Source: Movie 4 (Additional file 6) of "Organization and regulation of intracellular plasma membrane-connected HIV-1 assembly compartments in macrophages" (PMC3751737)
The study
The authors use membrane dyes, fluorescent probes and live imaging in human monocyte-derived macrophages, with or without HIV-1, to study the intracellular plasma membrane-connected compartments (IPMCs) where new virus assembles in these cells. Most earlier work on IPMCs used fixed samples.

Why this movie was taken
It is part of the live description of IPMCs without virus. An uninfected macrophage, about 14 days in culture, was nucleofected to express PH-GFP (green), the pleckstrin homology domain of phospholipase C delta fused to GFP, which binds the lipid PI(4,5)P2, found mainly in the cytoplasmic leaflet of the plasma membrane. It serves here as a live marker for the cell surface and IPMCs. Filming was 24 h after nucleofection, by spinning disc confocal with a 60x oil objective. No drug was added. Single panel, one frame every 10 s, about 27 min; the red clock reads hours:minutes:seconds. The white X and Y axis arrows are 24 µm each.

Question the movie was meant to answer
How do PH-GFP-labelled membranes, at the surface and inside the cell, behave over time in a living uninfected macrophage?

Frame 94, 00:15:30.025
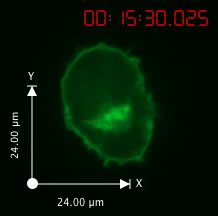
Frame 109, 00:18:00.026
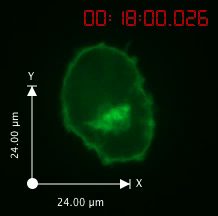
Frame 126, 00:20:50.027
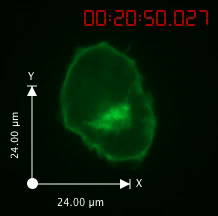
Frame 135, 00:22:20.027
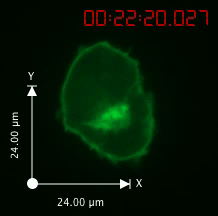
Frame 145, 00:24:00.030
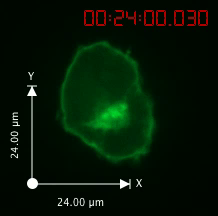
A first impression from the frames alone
The internal compartment lies along an arc joining two kinks in the cell outline, as if strung across the cell. Seen: as the cortex smooths, two persistent inflections remain, the notch on the ruffled flank and an angular corner low on the smoother flank. The compartment lies between them. Its blunt end faces the notch, with the faint PH-GFP line along the gap, and its needle-like tip points toward the corner. The line and compartment form one gently curved arc. The notes treat the line, the tip and the corner separately. Inference: the compartment may be the thick middle of a membrane fold or cleft that crosses the cell and pulls on the cortex at both ends. That would explain its anchoring and the kinks. No label is seen bridging the last few micrometres between tip and corner, and the alignment could be chance in one optical plane.

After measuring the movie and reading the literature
One surface link is real; string isn't shown
In this one living macrophage the bright internal membrane compartment has a faint membrane line to one side of the cell, which the authors already marked, but the idea that it is strung right across the cell and pulls in both sides is not supported.

What is missing comes first: nothing in these files can show a membrane running from flank to flank out of the imaged plane, or tension in it. That needs volumes, a surface dye and cutting. The tests that could be run went against the string idea.

The macrophage in Movie 4 carries one bright, wedge-shaped internal compartment labelled by PH-GFP. The parts the first reader described are real in this one cell. The notch is concave from about frame 50, and the corner sharpens from 0.13 to 0.41 per µm. The faint line is a true ridge in 8 of 8 time blocks, absent at 4 control places. It does not appear as the cortex smooths; it is there from the start, and the outline later draws in near its outer end.

The arc is weaker. The compartment's axis lies about 35 degrees off the line and misses the notch by several micrometres; the tip points within about 1 µm of the corner in the claimed frames but not early on. With 8-11 kinks available, two opposed directions each meet a kink 13-19% of the time, or 7-10% for one concave plus one convex. No label is shown bridging the last 3-4 µm, though the tip ends at a compression boundary that could hide a faint bridge.

The behaviour argues against a two-ended pull. While the corner sharpens it moves down 7 pixels, the compartment rises 2.5, and the gap widens from 3.2 to 4.0 µm; short-term motions are uncorrelated. The corner points outward, whereas an inward pull should dimple the surface (inference). In fairness, compartment and notch drift the same way over those frames. In Movie 5, the one other live PH-GFP cell, a clear strut ends on cortex without a concavity, and 0 of 1 such cells shows a strung compartment.

The paper already marks the line: Figure 3A' places an arrowhead on it, in this very cell, as a connection to the surface. It also reports two or more connections in 8 of 11 and 4 of 5 reconstructions, and tubes up to about 5 µm long are known from electron microscopy of infected macrophages. A hidden second connection at the tip would therefore be unsurprising.

What is left is a small, one-ended possibility: a standing connection may set where the outline folds in. The order of events fits in one cell; cause is untested, and Movie 5's clear strut speaks against a general rule. I judge the observation partly confirmed, the string interpretation unsupported, and the solid part already in the source.

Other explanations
1. A membrane fold spanning the cell and pulling on both ends: about 4%. For: late rough alignment; shared drift of compartment and notch. Against: 0 of 1 bridge, convex corner, corner moving away, widening gap, 35-degree mismatch of body and line.
2. One-ended anchoring, the line's foot fixing where the notch forms: about 12%. For: line precedes notch and the outline comes in toward its foot. Against: no frame-scale coupling; a clear strut without a notch in Movie 5; the line existed about 50 frames without a notch; the early inner edge may be the cell body margin with ruffles outside.
3. The line is an organelle boundary, not a surface connection: about 4%. The two sides differ by 3-7 grey levels. Against: brighter than both sides in 8 of 8 blocks.
4. Compression or drift made the pattern: rejected for line and kinks, which move across block positions and persist; compression may still cut the tip at x=80.

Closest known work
PMC3751737 (source, opened): nearest. Same cell, same line marked as a surface connection; multiple connections common. It does not mention the arc or kinks. Left as new: only that the line precedes the notch in this one cell.
PMC2743285 (opened, passages): electron microscopy of infected macrophages shows tubes 150-200 nm wide and up to about 5 µm long, some linking compartments to the surface. Same kind of link; fixed and infected; no outline effect in passages read.
PMC3726685 (opened, passages): live infected macrophages; about one third of compartments connected and connections can be transient. Infected, different labels; no outline effect in passages read.
PMC4919869, PMC3342280: abstract openings only.
No paper found in 5 searches links compartment connections to kinks in the outline.

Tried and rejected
A threshold contour sat too far outside the crest. The first crest tracer jumped onto the compartment tip, a false kink at 222 degrees; redone with the compartment masked (one failed run). A fixed line profile lost contrast late (0.3 in frames 149-165) because the line shifted; a ridge search that follows it found it in 8 of 8 blocks and not in 4 controls. The fixed gap profile overlapped the cortex; column values were used instead. Tip-corner coupling and a bridge were sought and not found. Movie 5's outline run first failed at the late frames and was redone; its left concavity jumps between positions, so it is weak evidence either way.

